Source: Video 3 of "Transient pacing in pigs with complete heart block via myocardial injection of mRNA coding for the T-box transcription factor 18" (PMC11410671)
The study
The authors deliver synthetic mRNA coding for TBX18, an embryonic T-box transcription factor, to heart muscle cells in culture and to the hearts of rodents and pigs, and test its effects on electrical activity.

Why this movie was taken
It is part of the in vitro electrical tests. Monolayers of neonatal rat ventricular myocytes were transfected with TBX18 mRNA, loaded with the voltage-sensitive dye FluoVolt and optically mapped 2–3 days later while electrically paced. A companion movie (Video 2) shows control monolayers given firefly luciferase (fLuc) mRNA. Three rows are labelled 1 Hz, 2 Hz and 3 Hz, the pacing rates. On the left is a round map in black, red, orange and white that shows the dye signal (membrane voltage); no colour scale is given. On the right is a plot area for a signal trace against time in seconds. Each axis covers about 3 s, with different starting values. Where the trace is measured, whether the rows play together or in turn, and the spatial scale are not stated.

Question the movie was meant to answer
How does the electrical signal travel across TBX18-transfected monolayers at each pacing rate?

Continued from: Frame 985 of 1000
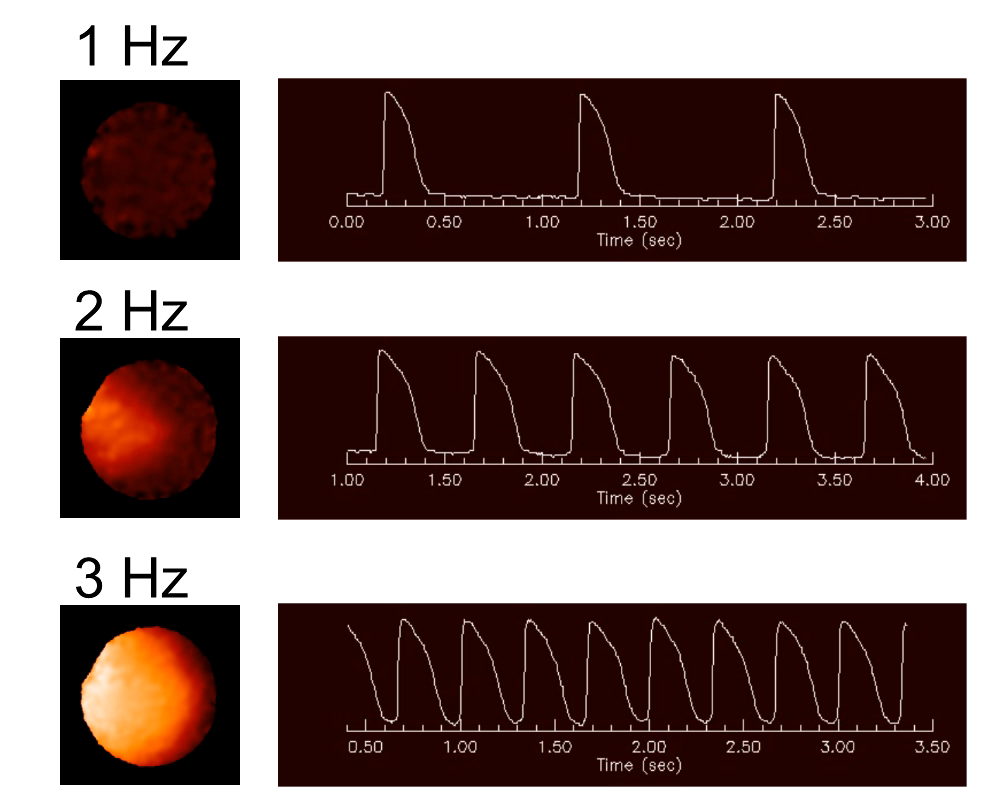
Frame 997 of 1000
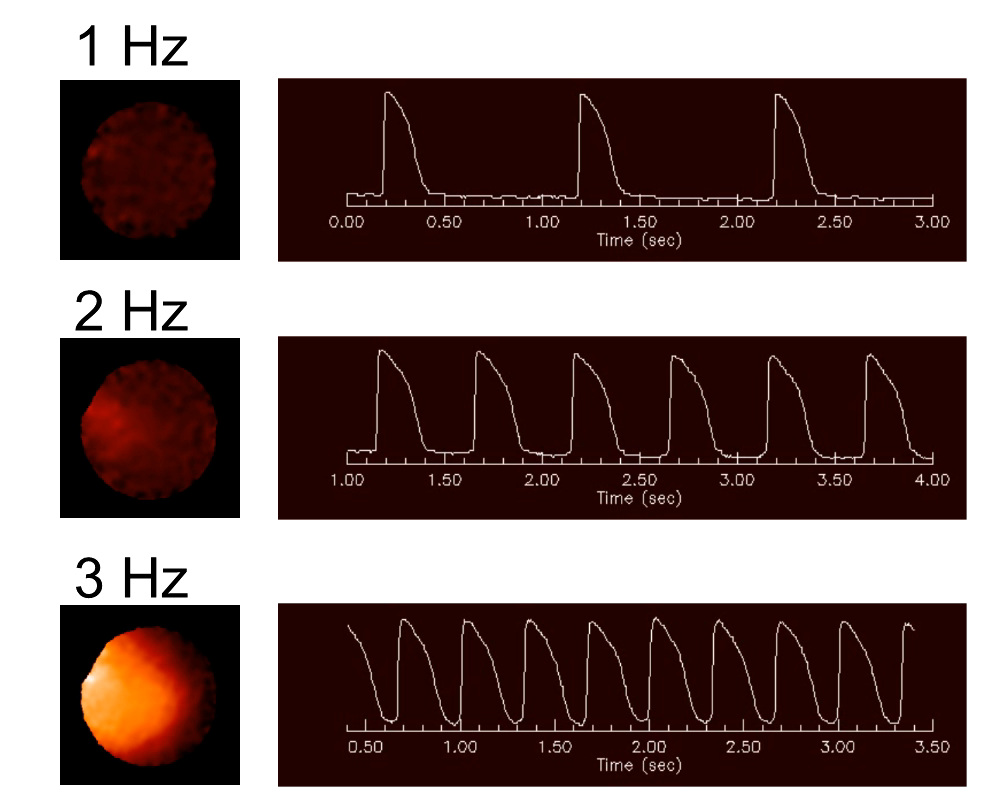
Potassium currents drive recovery in the 2 and 3 Hz sheets, without new excitation, over about 0.035 s by the trace clocks. The 3 Hz myocytes have just finished firing. The cells on the pacing side approach rest as a soft-edged crescent that widens inward fastest along one flank, while the rest of the sheet dims gradually. This edge seems to advance more slowly than the activation front did. If so, action potentials may be slightly longer toward the far side, though so broad a gradient is hard to time. The small far-margin focus already outlasts its neighbours, as on earlier beats.

The 2 Hz wedge fades to a faint patch at a similar far-margin site, and its map now nearly matches its flat trace. The 3 Hz trace is just past its peak while the origin recovers, again resembling a late-activated site, which earlier late-recovery mismatches left unsettled.

The 1 Hz cells reach nearly 3.0 s without spontaneous firing or a diastolic ramp.

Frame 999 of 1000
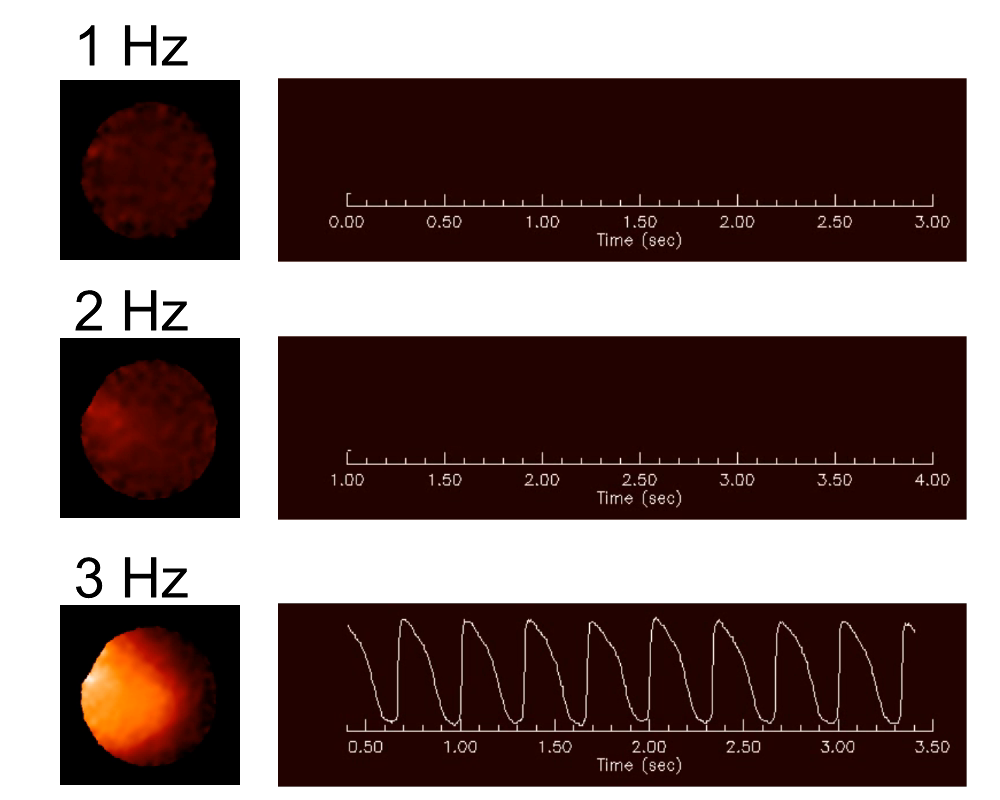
The myocytes barely change in this step. The 1 Hz sheet stays at rest, the 2 Hz far-margin patch fades a little further toward it, and the 3 Hz cells hold nearly the same early-recovery pattern, with the pacing side close to rest and the far-side cells still depolarized. The 1 and 2 Hz traces clear and restart because their plots have wrapped around, so their disappearance is not a loss of excitability.

All three sheets are now close to the states they showed in the opening frame. This is expected of steady one-to-one capture, since 3 s holds a whole number of cycles at each rate (three, six and nine beats), though a looped display could also make the ends match. The match also confirms that the opening 3 Hz pattern was repolarization, because this time the wave that preceded it was visible.

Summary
Neonatal rat ventricular myocytes act as a coupled sheet. Sodium current fires each cell, gap junctions pass current onward, and potassium currents then restore rest. By the trace clocks, the sheets conducted three, six and nine beats in 3 s at 1, 2 and 3 Hz, so every stimulus was apparently captured. Each wave arose at the same margin as a broad, nearly simultaneous band, then crossed as a continuous front in about 0.075, 0.085 and 0.10 s at 1, 2 and 3 Hz. The opening 3 Hz pattern was late repolarization.

Action potentials lasted about 0.15 s at half amplitude and 0.18–0.19 s at 80% recovery, with no clear change with rate. Recovery swept the same way as excitation, flanks before the central axis, and ended at a small far-margin focus. The 1 Hz cells rested flat between upstrokes near 0.2, 1.2 and 2.2 s. At 3 Hz each cell had only about 0.10–0.18 s of diastole, yet there was no visible block, re-entry, alternans or spontaneous beat. The final frame (999) nearly matched the first.

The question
At all three rates, the signal travels as one continuous wave from the pacing margin to the opposite side, beat after beat (frames 289, 407–459, 613–655 and 739–791; totals at 985). Conduction slows with rate: the 3 Hz crossing is about a third longer than the 1 Hz crossing on every beat, mostly through the middle third (about 0.03 s at 1 Hz, 0.045 s at 3 Hz) and less in the last quarter (0.035 and 0.04 s). The cause, perhaps incomplete sodium-channel recovery, is not shown. Absolute velocity cannot be given without a spatial scale.

This movie alone cannot show what TBX18 changed. In the companion fLuc movie, waves cross a sheet of similar displayed size in about 0.03, 0.04 and 0.05 s, so the TBX18 sheet takes two or more times as long at each rate. The control also slows at 3 Hz, so rate dependence is not specific to TBX18. Slower conduction fits the reduced Cx43 and slower monolayer conduction reported with adenoviral TBX18 (PMC6864514), but these movies show neither Cx43 nor replicates, and the scale and the amount of directly captured tissue may differ.

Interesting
1. The centre of the sheet repolarizes later than its rim, and a far-margin focus recovers last (frames 1, 487, 999). Axis cells midway across fire no later than the flanks but have action potentials about 0.05 s longer. The fLuc sheets also have longer action potentials at the centre, so TBX18 need not be the cause. The focus has a raised resting signal at 1 Hz and a distorted waveform, so an edge or contraction artefact is likely. Confidence is high that both repeat, low on cause. Test with a contraction blocker, several pacing sites, and staining for TBX18, Cx43 and Kir2.1 in the mapped dish.

2. TBX18 sheets have shorter action potentials than the fLuc sheets at every rate (half-amplitude about 0.15 s against 0.19–0.25 s). A lower APD50 was also reported in myocytes three weeks after AAV-TBX18 (PMC9408910). The wider 2 and 3 Hz traces do not contradict the rate-independent maps, because duration varies across the sheet and the recording sites are unknown. The 2 Hz trace fires about 0.08 s before any mapped cell, and the 3 Hz trace rises with the last ones. Confidence is moderate for these two recordings, low for a TBX18 effect. Test with replicate dishes and matched recording sites.

3. Paced cells show no diastolic ramp, most clearly at 1 Hz. TBX18 may give little pacemaker drive here, or pacing may suppress it. Confidence in the absence is moderate; in the cause, low. Test by stopping pacing, and record funny current and inward-rectifier current.

